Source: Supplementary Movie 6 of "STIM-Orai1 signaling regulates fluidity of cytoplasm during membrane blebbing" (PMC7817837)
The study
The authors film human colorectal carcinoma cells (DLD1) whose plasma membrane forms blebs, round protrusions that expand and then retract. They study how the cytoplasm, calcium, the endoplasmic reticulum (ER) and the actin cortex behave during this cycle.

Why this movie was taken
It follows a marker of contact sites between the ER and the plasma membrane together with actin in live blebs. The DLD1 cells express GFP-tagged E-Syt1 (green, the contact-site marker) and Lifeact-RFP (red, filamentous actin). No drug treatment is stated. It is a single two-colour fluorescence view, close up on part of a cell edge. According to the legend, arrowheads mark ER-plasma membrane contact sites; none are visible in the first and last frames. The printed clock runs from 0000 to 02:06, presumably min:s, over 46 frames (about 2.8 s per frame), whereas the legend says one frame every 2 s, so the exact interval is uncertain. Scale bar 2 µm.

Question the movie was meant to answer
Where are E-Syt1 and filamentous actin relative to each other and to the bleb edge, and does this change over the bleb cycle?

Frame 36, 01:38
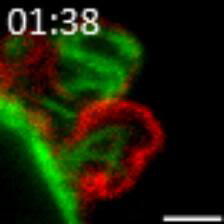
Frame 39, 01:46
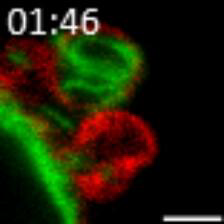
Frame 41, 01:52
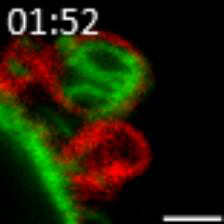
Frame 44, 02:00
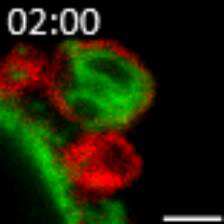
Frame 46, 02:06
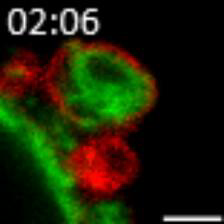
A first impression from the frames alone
ER leaves the bleb before the actin shell collapses, leaving an almost ER-free cortical compartment that keeps contracting. Frames: the E-Syt1 ring inside the retracting bleb shrinks toward the neck from 01:29 and is almost gone by 01:43-01:46. The Lifeact shell is still about 2-3 µm wide then and goes on shrinking to 02:06. The neighbouring protrusion also loses most E-Syt1 while its actin stays. Established: a retracting cortex should push the contents back, but it cannot by itself remove one component by more than a micrometre while the wall hardly moves. Inference: ER drains separately, by recoil of a stretched network, cytosol backflow or active transport. Late retraction would then need little ER, and calcium handling near the membrane could change abruptly. Tilt out of focus could exaggerate the loss.

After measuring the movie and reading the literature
The ER leaves a retracting bleb early
In two blebs from two movies with different ER markers, the endoplasmic reticulum nearly vanished from the imaged plane of a shrinking bleb while a bubble micrometres wide remained; in the one bleb where actin was followed, actin filled the space the ER had left.

A bleb inflates, ER streams in, actin rebuilds under its membrane and it shrinks. The first reader saw ER leave before the actin shell collapsed. What made it leave cannot be tested here: there is no z-stack, no cytosol marker beside the ER and no force perturbation of this stage.

The observation holds. In the main bleb the E-Syt1 network rounds into a ring and retreats to the neck. From 01:29 to 01:55 the bleb loses 43% of its area in this plane and the ER 89%. At its fastest, from 01:38 to 01:46, the ER front moves about four times as fast as the wall; over the whole interval it is about twice as fast. So the wall is nearly still only briefly. Meanwhile an adjacent bleb gains green signal, which rules out bleaching and whole-field defocus.

Actin adds a detail. The space between ER and wall is dim in Lifeact up to frame 37, then rises about two- to three-fold by frame 42. The late compartment is not an empty shell. But the two steps overlap: mean Lifeact inside the bleb rises steadily while ER is leaving, and the left neighbour swaps ER for actin simultaneously. Displacement by actin therefore remains a real rival.

How general is it? Near-complete loss of ER from a still-large bleb was seen in 2 of 4 usable blebs. Movie 5, with Sec61β and a membrane marker, is the second: the ER share stays near 0.45 until 55 s, then falls to 0.06 by 01:15. In Movie 7 before drug, two blebs show a fall in ER share, then a rebound, which may be neighbouring ER entering the box. All are single planes, and the paper's own 3D series still shows ER in an actin-rich bleb at 55 s.

I favour withdrawal of the ER network after its contacts release, by recoil or backflow, at about 55%. That the cortex cannot do this alone is not shown.

The paper reports the loss of ER-membrane contacts and pictures the separation (Fig. 4a,b), and a referee noted the detachment. I found no description of ER emptying ahead of the wall, or of actin filling the space, in the passages read or in open literature searched. Ezrin T567E blebs with little visible ER retract anyway, so ER-poor retraction is not surprising. This is a modest, measured extension of a known detachment.

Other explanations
1. Displacement by a thickening cortex or inward-growing actin mesh as main cause (about 25%). For: interior Lifeact rises 27 to 71 over frames 28-39 while ER is leaving, and interior area falls 73%; left neighbour exchanges ER for actin simultaneously. Against: the widening gap itself is dim in actin, 25-37, up to frame 37; a sparse mesh is not excluded.
2. Plane effect (about 20% as main cause): ER still in the bleb above or below. For: single plane; 3D Supplementary Fig. 4b still shows ER in an actin-rich bleb at 55 s. Against: continuous retreat to the neck with a sharp front and the same in Movie 5. Cannot be settled here.
3. Proportional emptying: against, ER share falls 0.38 to 0.08 and 0.45 to 0.06; for, Movie 5 is proportional up to 55 s.
4. Bleaching, scaling, splicing: rejected.
5. The first reader's premise that a retracting cortex cannot do this by itself: not established. Unequal outflow through the neck under pressure remains possible.

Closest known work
Nearest: PMC7817837 (source, opened). Same movies; reports loss of ER-PM contacts and pictures the separation. Left as new: the ER share falling faster than bleb area, and actin filling the vacated space. 
PMC13083957 (later work, DLD1 cells, opened by keyword): bleb cytoplasm regains its actin meshwork in retraction (citing Chikina 2019); poroelastic cytoplasm; no ER measurement in passages seen. 
PMC4632591 (retraction model, opened by keyword): membrane, cortex and pressure, no cytosol hydrodynamics; no ER in passages seen. 
PMC10778383 (opened by keyword): vimentin and blebbing; no ER result in passages seen. 
PMC3632088 (abstract only): ER-PM junctions slide and dissolve during tail withdrawal of migrating cancer cells; no blebs in the abstract. 
PMC2064524: not in the open collection; older closed papers on bleb contents are unchecked.

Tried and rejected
Inner-ridge trace shrinks too fast after frame 38 as actin fills the interior; kept as a cross-check. ER areas in a check and kymograph values in a check after frame 42 are contaminated by body rim and a new bleb. Movie 7 bottom box is clipped by geometry and rejected although its share also fell. Bleaching and whole-field defocus rejected. An earlier version of this report said the right Movie 7 bleb lost ER and size together; the numbers show ER -65% against bleb -26% by frame 8, then a rebound, and this is corrected. The earlier claim that actin rises only after the ER has gone was too strong and is withdrawn. The abrupt calcium change proposed by the first reader was not tested.

